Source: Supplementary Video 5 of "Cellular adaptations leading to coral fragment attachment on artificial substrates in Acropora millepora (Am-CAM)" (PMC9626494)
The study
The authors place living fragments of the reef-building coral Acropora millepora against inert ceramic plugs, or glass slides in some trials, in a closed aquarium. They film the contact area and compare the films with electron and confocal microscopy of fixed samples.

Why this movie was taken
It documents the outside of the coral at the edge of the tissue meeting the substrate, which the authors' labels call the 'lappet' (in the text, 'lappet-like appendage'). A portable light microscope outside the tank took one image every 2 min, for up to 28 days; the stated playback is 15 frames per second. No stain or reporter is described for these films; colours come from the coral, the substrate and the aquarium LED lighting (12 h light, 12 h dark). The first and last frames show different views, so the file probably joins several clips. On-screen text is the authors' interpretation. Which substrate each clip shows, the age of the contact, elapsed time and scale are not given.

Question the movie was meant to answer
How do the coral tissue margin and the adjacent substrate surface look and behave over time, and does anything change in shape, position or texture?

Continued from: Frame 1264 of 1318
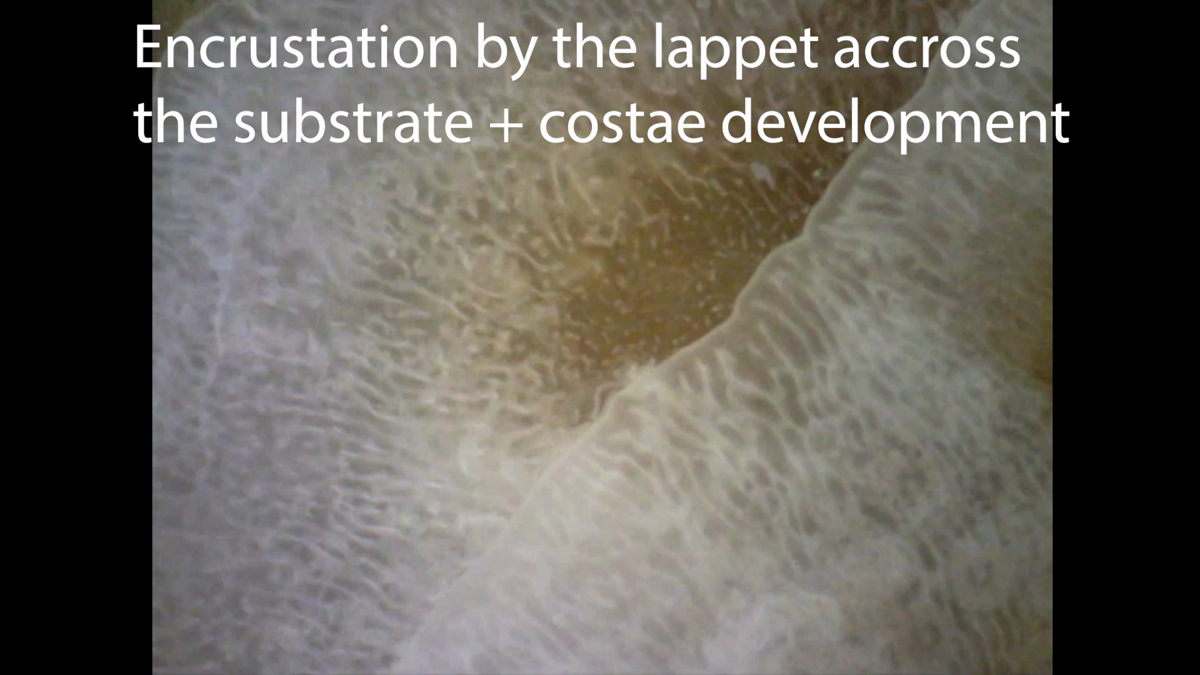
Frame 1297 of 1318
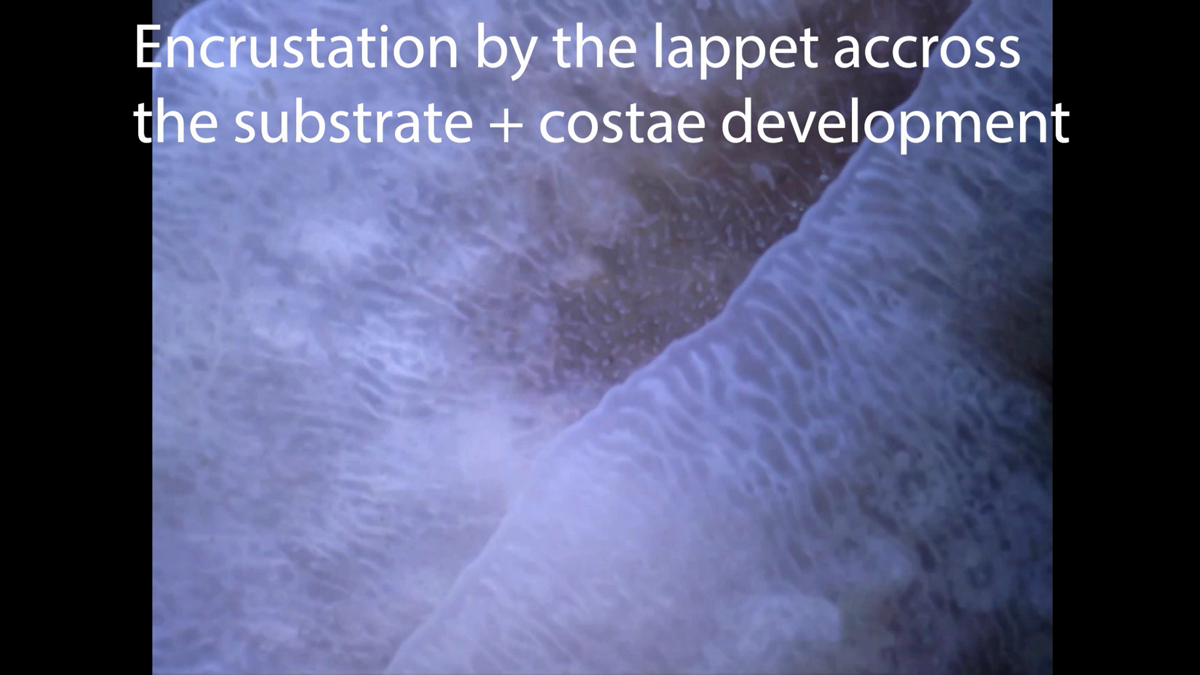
The lobe ends this stretch of the replay with a smooth rim and slight gain, while the filaments at its contact with the sheet go quiet. Late in the warmer light a curled thread still reaches out from the rim and shortens to a tuft; it is gone in blue and stays gone as the light whitens. This is the same footage as in the first pass, so it adds no second test of whether light or overgrowth is responsible.

The rings are more informative on second look. One toward the lobe's rear is visible throughout and keeps its place; others there stand out in blue, and a small scalloped ring shows clearly among the front ridges only at the end. Its late appearance, unlike the steady ridges around it, fits soft tissue opening or rising better than sudden mineral deposition. I now lean slightly toward budding polyps, which in other *Acropora* arise on encrusting bases, but no mouth or tentacles can be confirmed, and contrast changes too.

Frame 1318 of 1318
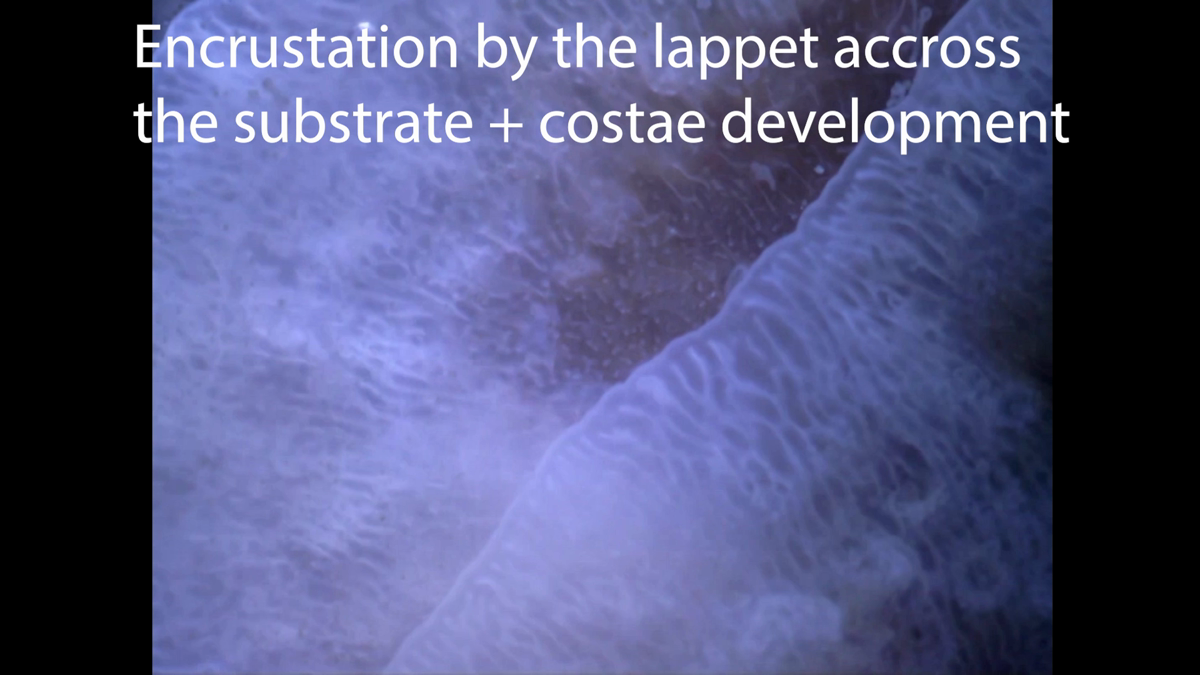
The lobe holds its ground while fine, pale projections come and go at its rim, in the same footage that closed the first pass. A fringe emerges where the upper rim meets the browner surface, reaches outward, shrinks to a tuft, disappears, then returns. By the end a small translucent bulge also protrudes partway down the rim. The first bout starts and stops before the final shift to bluer light, so that shift did not trigger it. The projections leave from places other than the earlier contact point and withdraw again, which fits mesenterial filaments deployed along the margin. The surface beside them shows no visible loss.

The main ridges stay put, as anchored early costae or stable folds would. The small ring among them remains visible but gains no tentacles or clear mouth, so a budding polyp is still only a possibility. This clip supports encrustation with ridges added behind a smooth, filament-bearing margin, although mineral beneath it cannot be seen. The bulge-and-retract pulses of the first margin are not evident at this one.

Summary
*Acropora millepora* extends a sheet of living tissue over new ground and, as known from other work, deposits aragonite beneath it. In the first clip (frames 1–778) the lobe pulsed while gaining no net ground. Four labelled pulses (near frames 127, 345, 528 and 756) sent an outward bulge along its border within about 15 to 20 frames in the three later ones, followed by retraction past the old line and slow recovery. Two of these waves ran down the lobe and the last ran up. Near frame 183 almost all the coral in view contracted together, and a smaller, unlabelled bulge followed. Muscle acting on shared fluid explains these movements best. No dark phase is seen, so this clip probably spans one lit period or has night images cut. A second margin (frames 781–1048) advanced about a tenth of the view's width over roughly six light cycles. Ridges stayed fixed as its rim moved ahead, and mesenterial filaments repeatedly crossed the ground in front. Frames 1051–1318 repeat that clip.

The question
The movie answers this well for the surface. The margin is a smooth-edged, flexible, contractile lobe or sheet that follows the ground closely. Its position oscillates in the first clip: bulges reach about one tentacle's width, and pulses recur every 180 to 230 frames without being strictly regular. In the second clip it advances and keeps its gain, with most of it between frames 781 and 961 falling in steps where nights were probably left out. Texture changes too, as further ridges appear on newly covered ground behind the rim. The exposed substrate keeps its pits and grains until covered; probable oxygen bubbles grow in whiter light and are gone after the blue phases, but no etching or clear algal spread is seen. Attachment beneath the tissue and the mineral nature of the ridges remain unproven.

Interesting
The lobe's pulse is a travelling wave that can start at either end (down at frames 337–355 and 520–538, up at 748–763). A contraction moving through the lobe's own muscle, rather than fixed flow from one polyp, could explain this; confidence is moderate. Dye or particles in the canals, with faster imaging and muscle relaxants, would separate fluid drive from muscle. Whether pulsing aids later advance is unknown.

The coral's filaments extend ahead of and along the rim (threads at frame 844, a loop at 982, a curled thread at 1009, new sites at 1033–1048). I am confident that they are mesenterial filaments, which stay active through encrustation in related corals and may clear the surface (PMC12567118). Comparing biofilm on visited and unvisited ground would test cleaning. No loss of the neighbouring tissue is visible.

Ridges lie behind a smooth rim, join into a mesh farther back, and do not travel with the rim (frames 826–1045). This favours anchored early costae over loose folds, with moderate confidence. Calcein pulse labelling, followed by micro-CT or electron microscopy of the same filmed margin, would separate skeleton from folds.

